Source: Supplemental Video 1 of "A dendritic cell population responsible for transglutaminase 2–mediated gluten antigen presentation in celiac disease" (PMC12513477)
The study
The authors use fluorescent chemical probes to ask which cells have active transglutaminase 2 (TG2), an enzyme that modifies gluten peptides in celiac disease, and how these cells handle TG2 substrates. They work with cultured mouse cells, mouse intestine and human blood cells.

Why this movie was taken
To follow the probe HB-230 over time in living cells. The cells are mouse bone marrow-derived dendritic cells, grown with GM-CSF and plated on poly-L-lysine-coated glass; no genotype is given for the movie. HB-230 is an irreversible inhibitor of catalytically active TG2 carrying the dye sulfo-Cy5. It was added at 2 µM just as imaging began. Red is taken to be HB-230, including probe in the medium; blue is probably a nuclear stain, though the paper does not name the dye for this movie. Single panel, confocal, 37°C and 5% CO2, one image per minute. The printed clock runs from 1 to 101 min (the methods say 90 min). No scale bar is visible in the frames supplied.

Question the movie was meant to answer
What happens to the HB-230 signal in and around these cells over time after the probe is added?

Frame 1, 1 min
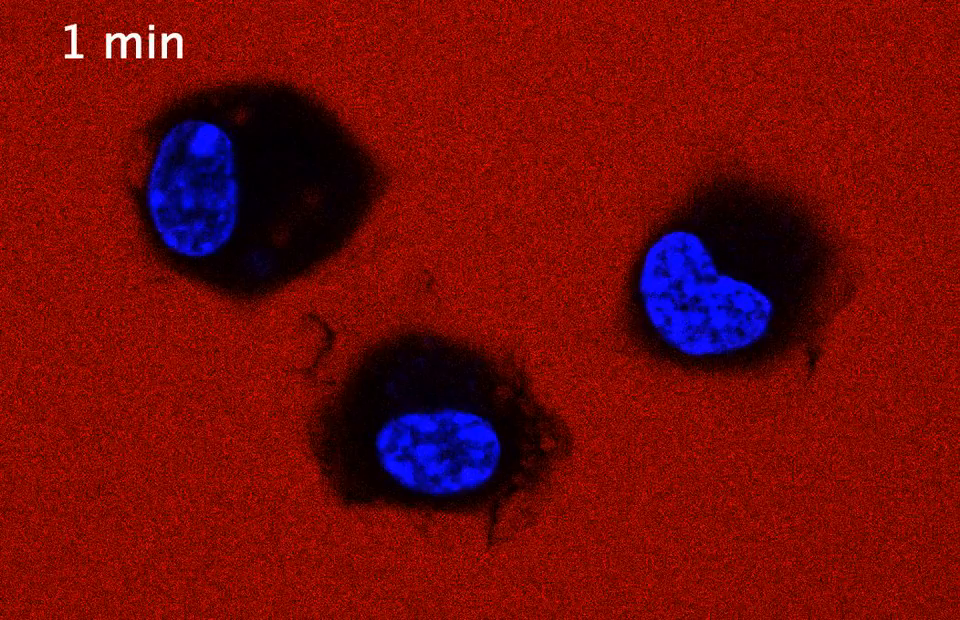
Three dendritic cells sit in medium containing HB-230, and their plasma membranes are keeping it out: the probe fills the surroundings while the cell bodies appear as dark silhouettes. This fits sulfo-Cy5, whose charged sulfonates should hinder passive crossing of membranes. The nuclei, probably marked by a DNA stain, are oval to kidney-shaped and lie off-centre, with the bright chromatin clumps typical of mouse cells.

Immature dendritic cells normally sample their environment by macropinocytosis and receptor-mediated endocytosis, sending cargo through endosomes to lysosomes. One cell has thin, probe-excluding folds and processes at its edge, probably ruffles or veils, the type of membrane that can enclose fluid. From other work, TG2 is largely held inactive in the cytosol by GTP and low calcium, whereas high extracellular calcium favours its active form, although oxidation can switch it off. HB-230 covalently traps active enzyme, so the movie can test whether signal builds up at the surface or inside.

At 1 min no cell has a probe-bright rim. One contains a few faint spots of probe signal in its cytoplasm, possibly the first fluid-filled vesicles, though autofluorescence or out-of-focus medium could explain them. Spots alone would not distinguish TG2-bound probe from swallowed medium.

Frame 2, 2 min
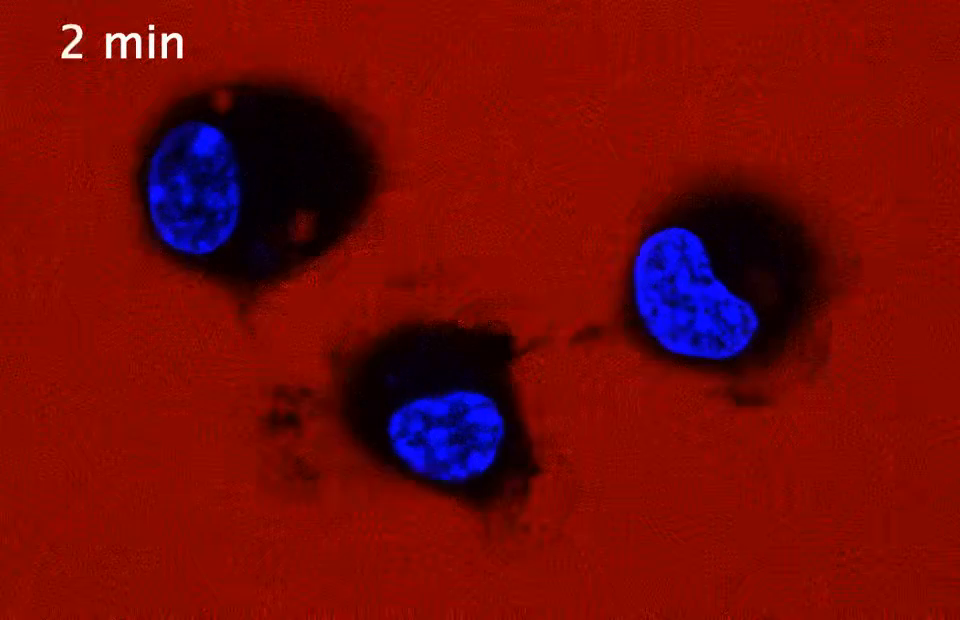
The dendritic cells are remodelling their edges within a minute, and one may be taking in medium. The middle cell has lost the lacy folds along one side, which is now a straight, cornered edge, while thin probe-excluding processes appear on other sides, one pointing toward its neighbour. Its nucleus has shifted and tilted with the cell body. This speed suggests actin-driven ruffles and veils extending and folding back, though one optical section cannot separate retraction from movement out of focus.

In the cell that already had faint spots, two cytoplasmic spots are now clearer, one near the edge beside the nucleus and one across the cell. They look no brighter than the medium, as expected for macropinosomes holding swallowed fluid, which makes autofluorescence less likely; surface infoldings remain possible, and compression blurs their outlines. The rest of the cytoplasm stays dark and no membrane has a bright rim, so there is still no sign of HB-230 being concentrated by active TG2.

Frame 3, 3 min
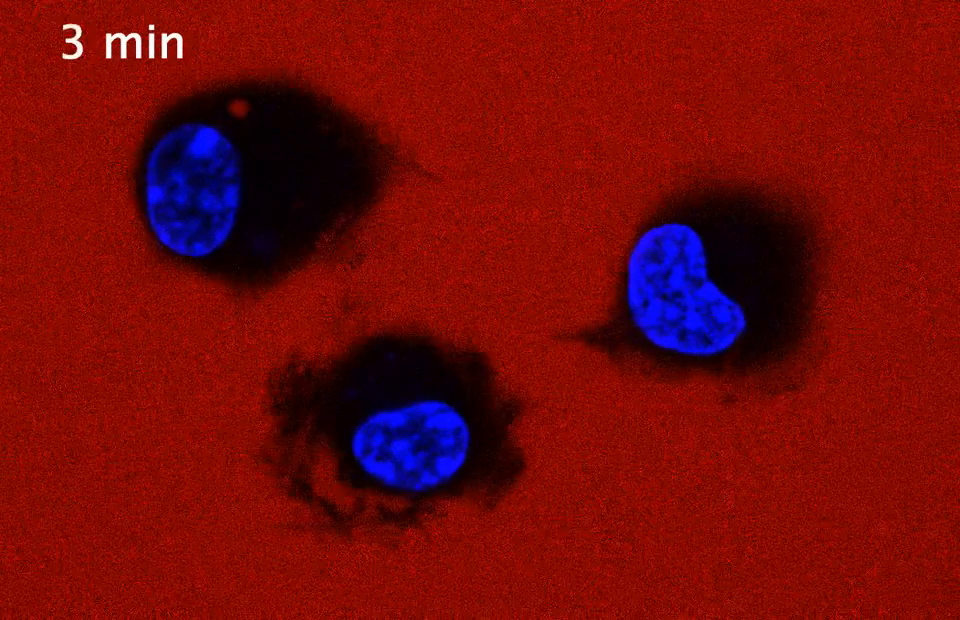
The middle dendritic cell is throwing out a new round of ruffles, the membrane activity that can precede macropinocytosis. Its straight edge has become scalloped, and on the opposite side curved, probe-excluding folds now partly surround a pocket of medium beside the nucleus. The pocket still looks open in this section, so it is a possible cup and not yet uptake. The nucleus has moved toward these folds, suggesting that the cell body is shifting with its actin-driven edge.

In the cell with spots, the one near the edge persists as a compact, round body slightly displaced along the margin, which strengthens the case for a fluid-filled vesicle. The other spot has gone, so it may have been an infolding, or a vesicle that left focus.

The kidney-shaped-nucleus cell now has a tapered process, so part of the process I assigned to the middle cell probably belonged to this neighbour. No surface is enriched in HB-230.

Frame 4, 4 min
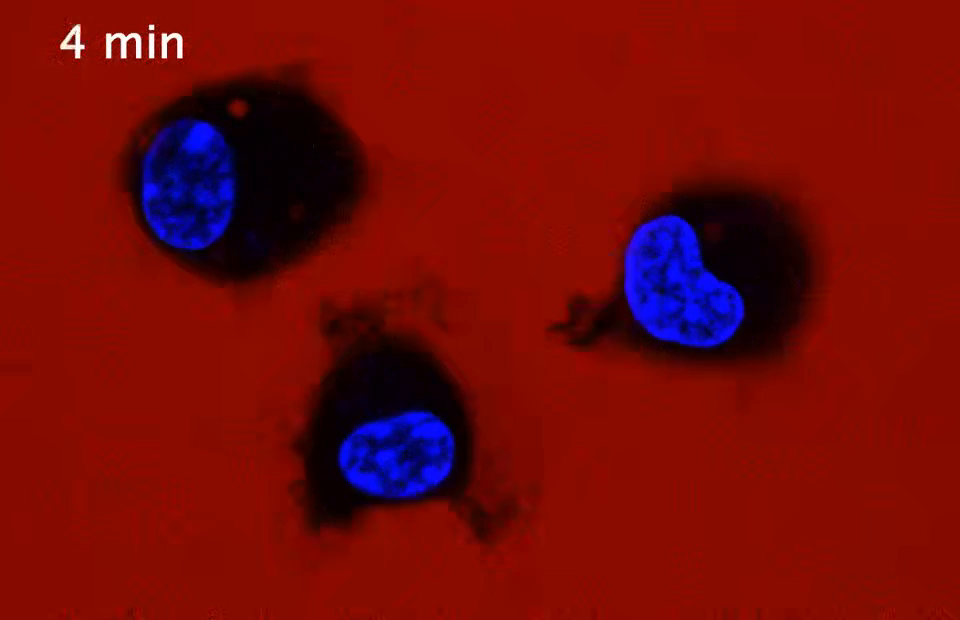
The middle dendritic cell has swept away one set of ruffles and raised another, and its possible macropinocytic cup seems not to have produced a vesicle. The folds around the medium pocket are gone, and no probe-filled body lies in the nearby cytoplasm. The cup probably collapsed without sealing, as many ruffles do in other cells, although a vesicle outside this optical section would be missed. The cell body is now compact and bell-shaped, with fresh lacy folds at its apex and one lower corner, so its protrusive activity has probably moved to new sites.

The kidney-shaped-nucleus cell's tapered process has become a ruffled, forked tip partly enclosing medium, and a very faint spot lies near its nuclear notch, possibly an early vesicle.

In the cell with spots, the edge spot persists at nearly the medium's brightness, about 85% of it, supporting a retained vesicle of swallowed fluid, and a dimmer one has appeared deeper. The cytoplasm otherwise stays dark and no surface has a bright rim, so uptake remains sparse, with no evidence yet of TG2-dependent retention.

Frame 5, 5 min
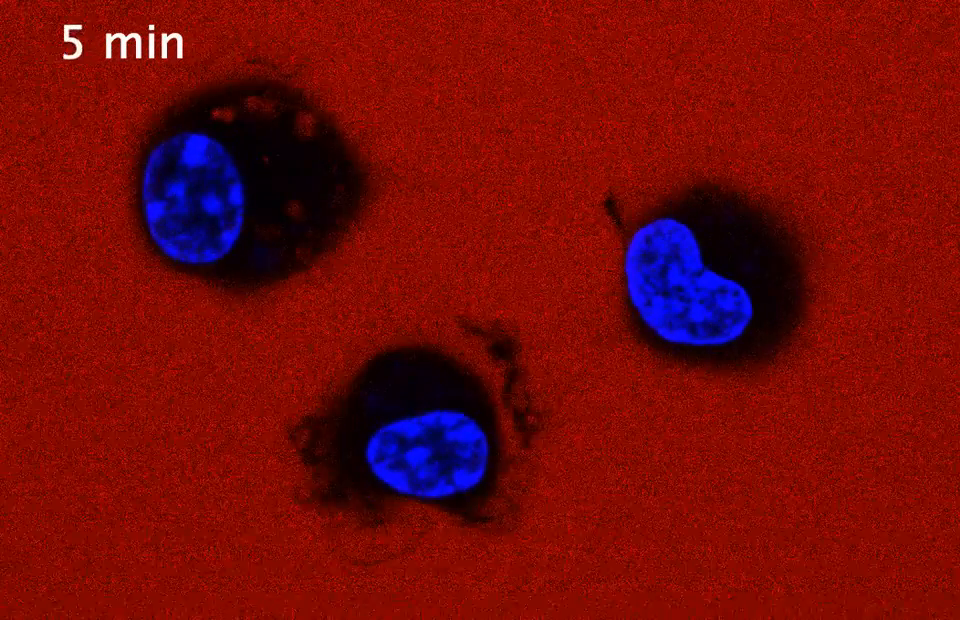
The cell with spots now seems to be taking in medium at several places. Where it had two spots, it now has three or so irregular probe-filled bodies beneath one margin and smaller ones deeper toward the cell centre. Faint folds lie just outside that margin, so ruffles there are probably closing over fluid, although the outermost bodies could still be open infoldings. They look about as bright as the medium, which fits swallowed probe without requiring capture by TG2. This frame is less smoothed by compression, so some faint spots may have been present earlier but hidden.

The middle cell has rounded up and its nucleus has shifted toward a new veil along that flank, with a strip of medium between veil and body. It shows no internal spots, so ruffling alone is not yet giving visible uptake.

The kidney-shaped-nucleus cell has lost its forked tip and shows a thin process elsewhere. Its faint spot has gone, weakening my early-vesicle reading. No cell has a bright rim.

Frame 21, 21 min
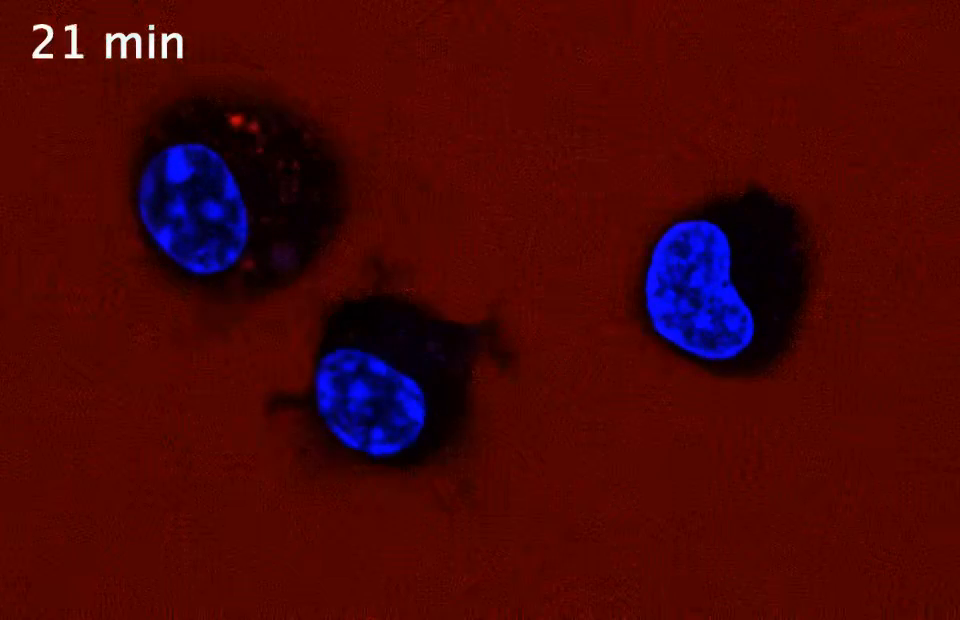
The cell with spots is now concentrating HB-230 inside vesicles: two or three compact bodies beneath its margin reach about twice the medium's brightness, and finer puncta are scattered deeper in the cytoplasm. The medium dimmed by almost 40% from 5 min before levelling off, perhaps through probe loss, mixing or focus, but the brightest bodies also exceed its 5 min level, so freshly swallowed fluid alone no longer explains them. Macropinosomes in macrophages shrink by losing ions and water and concentrate their contents (PMC9203271); binding to active TG2 or a surface receptor could add to this.

A rounded body in this cell carried nuclear-stain signal from the start, probably an acidic endosome or lysosome holding dye. It has risen from under a tenth to about 40% of the medium's HB-230 level, so probe is reaching a compartment that already existed.

From 12 to 20 min an irregular patch, about 1.3 times the medium, came and went just outside this cell, so some probe also collects pericellularly, on a thin lamella or shed material. No bright rim outlines the cells, and the diffuse cytosol stays dark.

The middle cell wanders back and forth by less than a nuclear length, most recently toward this neighbour. It and the kidney-shaped-nucleus cell show almost no vesicular probe, perhaps reflecting the mixed nature of GM-CSF cultures.

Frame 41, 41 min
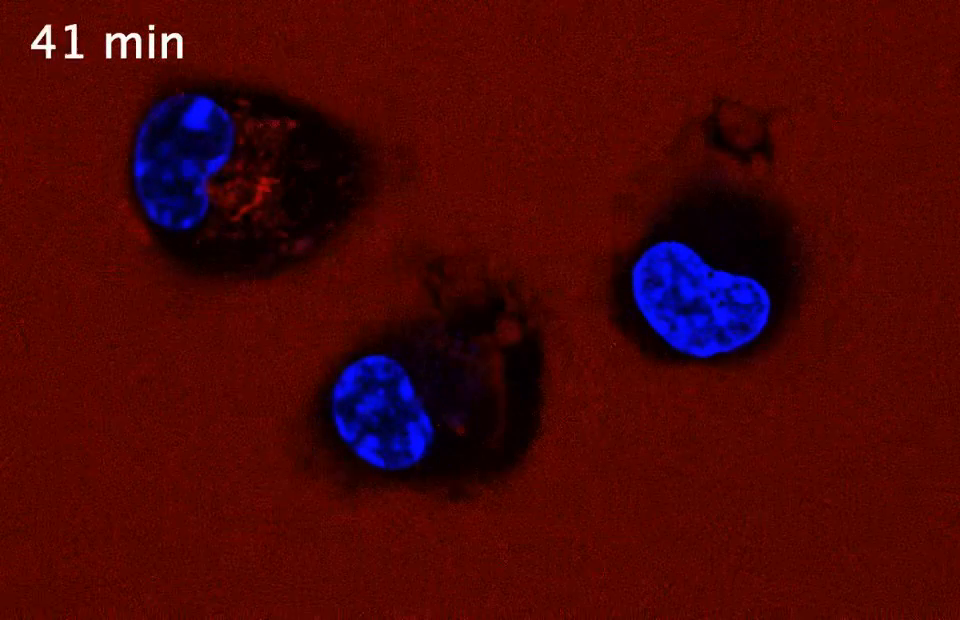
The dendritic cell with the strongest uptake shows vesicles filling, concentrating and then giving way to a network beside the nucleus. Two round bodies only slightly brighter than the medium appeared against its nucleus by 25-26 min, one pressing a dent into it, and look like newly formed macropinosomes. One rose from about 1.2 to 2.4 times the medium by 34 min while becoming more compact, as expected of a macropinosome losing water.

From about 34 min short, bright, partly branched lines spread among the puncta beside the nucleus, and the nuclear notch now faces them, a common site for the centrosome, although cell rotation could also reveal it. In macrophages shrinkage favours budding of tubules from macropinosomes (PMC9203271), so these are probably tubular endosomes or lysosomes, although packed vesicles could look similar. The body carrying nuclear-stain signal has meanwhile filled to roughly 80-90% of the medium's level, strengthening the case for delivery into late compartments. A pericellular patch, up to 1.5 times the medium, flanked this cell at 31-36 min.

The middle cell carries a few faint puncta near its nucleus, and a long veil holds medium along its flank. The kidney-shaped-nucleus cell throws out a fold around a medium pocket yet stays nearly empty. Ruffling alone therefore does not predict accumulation, and nothing here shows whether active TG2 holds the probe.

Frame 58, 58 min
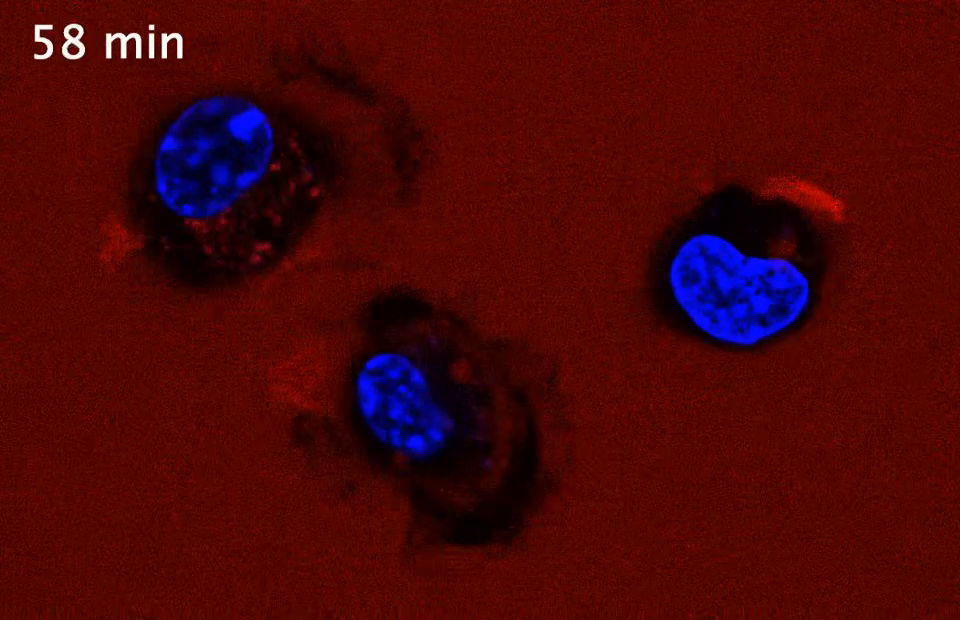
HB-230-bearing material has drifted up to the kidney-shaped-nucleus cell, and that cell may have caught some of it. From 43 min bright pieces entered the field together, crossed about a nuclear length per minute and passed alongside the cell, the brightest over twice the medium's level. A bright piece abutted its margin at 51-52 min, none was visible there at 53-54, and a crescent then appeared on another stretch of margin from 55 min and widened. The crescent is therefore probably captured debris or shed membrane, although I cannot link the pieces through the gap and probe bound to the cell's own lamella remains possible. TG2 exposed on material from lysed cells could trap probe, as could nonspecific binding.

Fainter patches flank the other two cells, the middle cell's fading and returning in nearly the same place from 48 min. These could be thin lamellae or material on the substrate.

The strongest endocytic cell kept its perinuclear lines until about 52 min and then replaced them with puncta spread through the cytoplasm. Its nucleus now looks oval, so the notch was transient or a matter of orientation.

The middle cell kept round bodies of about medium brightness for several minutes, probably sealed macropinosomes; one, against its nucleus from 45 to 55 min, reached about 1.2 times the medium. A similar body has just appeared near the kidney-shaped cell's nuclear notch, though an infolding is possible.

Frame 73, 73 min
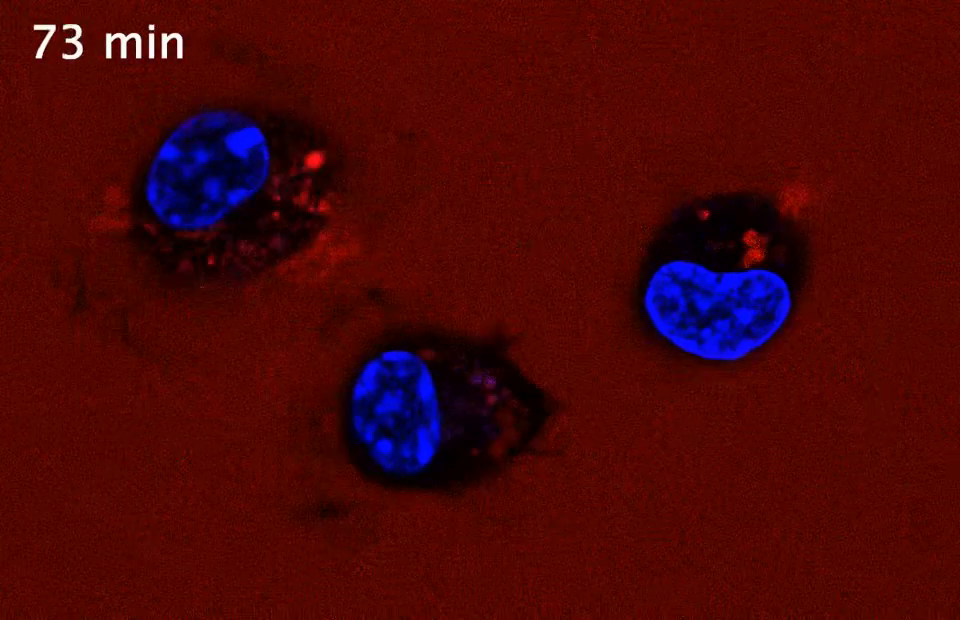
The strongest endocytic cell has matured what looks like a macropinosome almost minute by minute. At 60 min a large round body matched the medium; over the next 13 min it drew in beside the nucleus, narrowed to about half its width and rose past three times the medium, where the display saturates. Water loss would concentrate trapped fluid in this way, and the volume lost is enough to account for roughly the measurable rise, so binding to TG2 is not required here, though not excluded. The cell also keeps its scattered puncta, and a pericellular patch has strengthened along its flank.

The kidney-shaped-nucleus cell has now joined in. After a brief bright spot at 65 min, a vesicle over twice the medium's level appeared near its nuclear notch at 70 min and was followed by neighbours, leaving a lobed cluster and a smaller body near the margin. The sudden onset could reflect fusion or entry into focus, and the round body at 58 min did not persist visibly. This cell's crescent had shrunk to a small patch by 64 min, so engulfment of the captured or surface material is an attractive source, though detachment would look similar.

The middle cell's puncta are more numerous but mostly dim. Several also carry signal in the nuclear-stain channel, perhaps dye trapped in lysosomes or autofluorescence. TG2 dependence remains unresolved.

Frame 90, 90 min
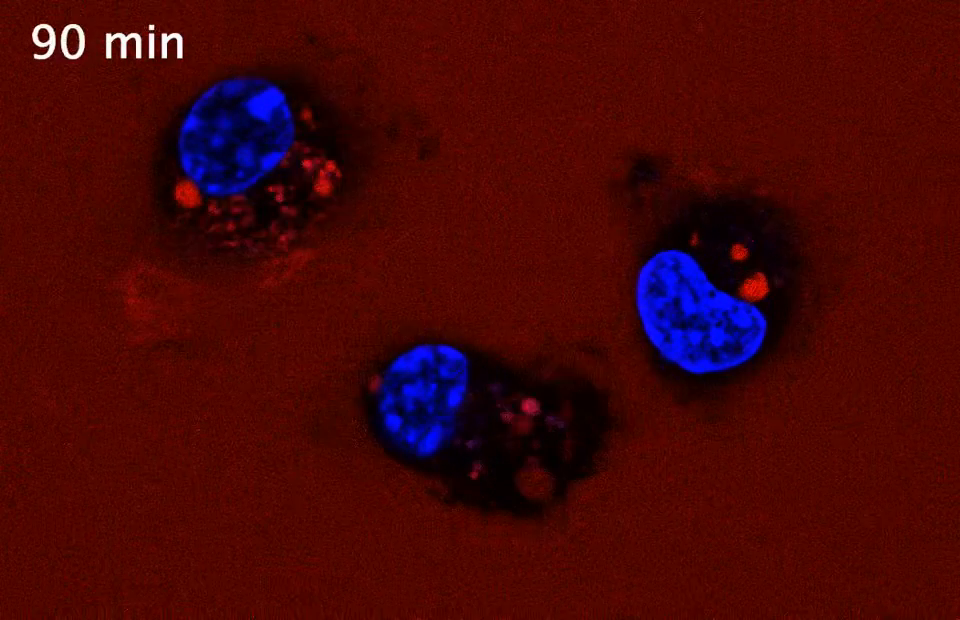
All three dendritic cells now hold HB-230 in vesicles brighter than the medium, and the middle cell shows where its bright one came from. Two round bodies of about medium brightness were present in it at 74 min. The larger can be followed in most frames: it narrowed to about half its width, reached about twice the medium by 87-90 min, and gained nuclear-stain signal that it lacked at first. This fits a macropinosome shrinking and merging with dye-holding lysosomes; its brightening is no more than the volume loss could produce. The cell's veils still fold around medium, and another large body at medium brightness now lies in its cytoplasm, probably newly sealed. This softens my view that ruffling poorly predicts accumulation: concentration may simply lag.

The strongest endocytic cell seems to have taken in a pericellular patch. The patch, already brighter than the medium at 73-74 min, gathered at the margin at 75 and became a compact body beside the nucleus by 77, about 2.3 times the medium, where it remains. This looks more like engulfment of probe-bearing material than fluid uptake.

The kidney-shaped-nucleus cell has exchanged its lobed cluster for two compact bodies, the larger having brightened quickly in the nuclear notch at 83-85 min, consistent with fusion or entry into focus.

A ring-like patch appeared outside the strongest endocytic cell at 87 min and has moved toward it, favouring a mobile lamella or loose material over a deposit fixed to glass. The cytosol stays dark, and TG2 dependence is still untested.

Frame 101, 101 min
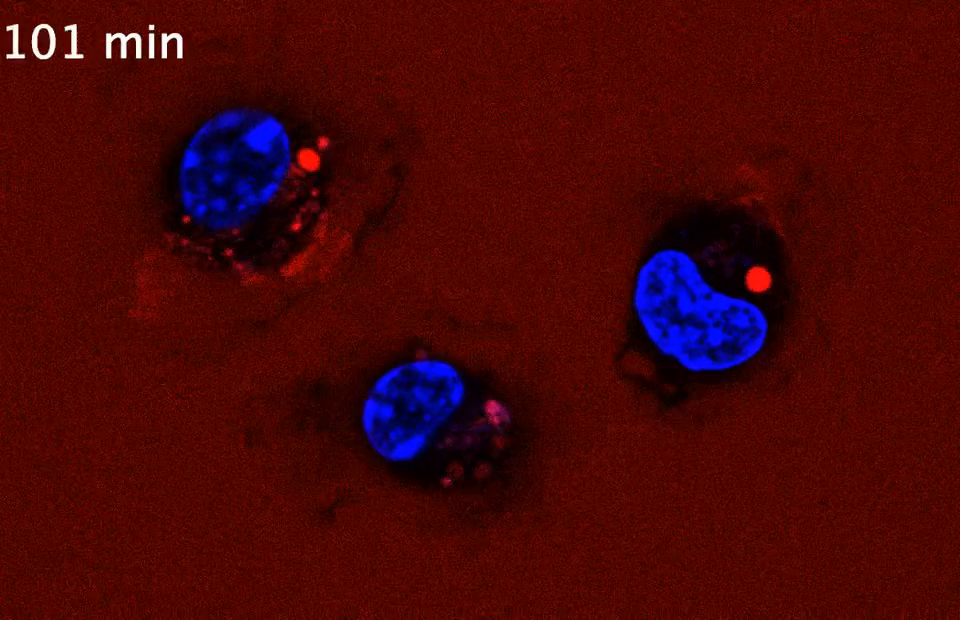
The dendritic cells now keep much of their HB-230 in a few very bright compartments, probably late endolysosomes. In the kidney-shaped-nucleus cell, the body by the nuclear notch became smooth and round by 93 min and reached the display's limit, while its bright partner stayed apart from it and dimmed to the medium's level by 97 min. Fusion of the two was therefore not seen; the partner probably left focus, emptied or broke up.

In the strongest endocytic cell, a bright body seen on one flank of the nucleus until 92 min was lost for three minutes, reappeared there brighter at 96, and from 97 to 101 min lay along the other side of the nucleus. This is probably one body passing over or under the nucleus, by transport or cell rotation, and focus could explain its gain in brightness.

The middle cell has become more compact. Its large macropinosome disappeared within a minute of 90 min, too abruptly for gradual shrinkage, so it reopened, divided or left focus. Two smaller round bodies, near or just below the medium's brightness, were seen from 94 min and have not yet concentrated, while its older vesicle remains at over twice the medium and carries nuclear-stain signal.

Probe-rich patches persist beside the strongest endocytic cell. Over the movie, excluded probe became vesicular and partly pericellular, while the cytosol stayed dark. Without a TG2-deficient or blocked control, this shows uptake and concentration but not the cause of retention.

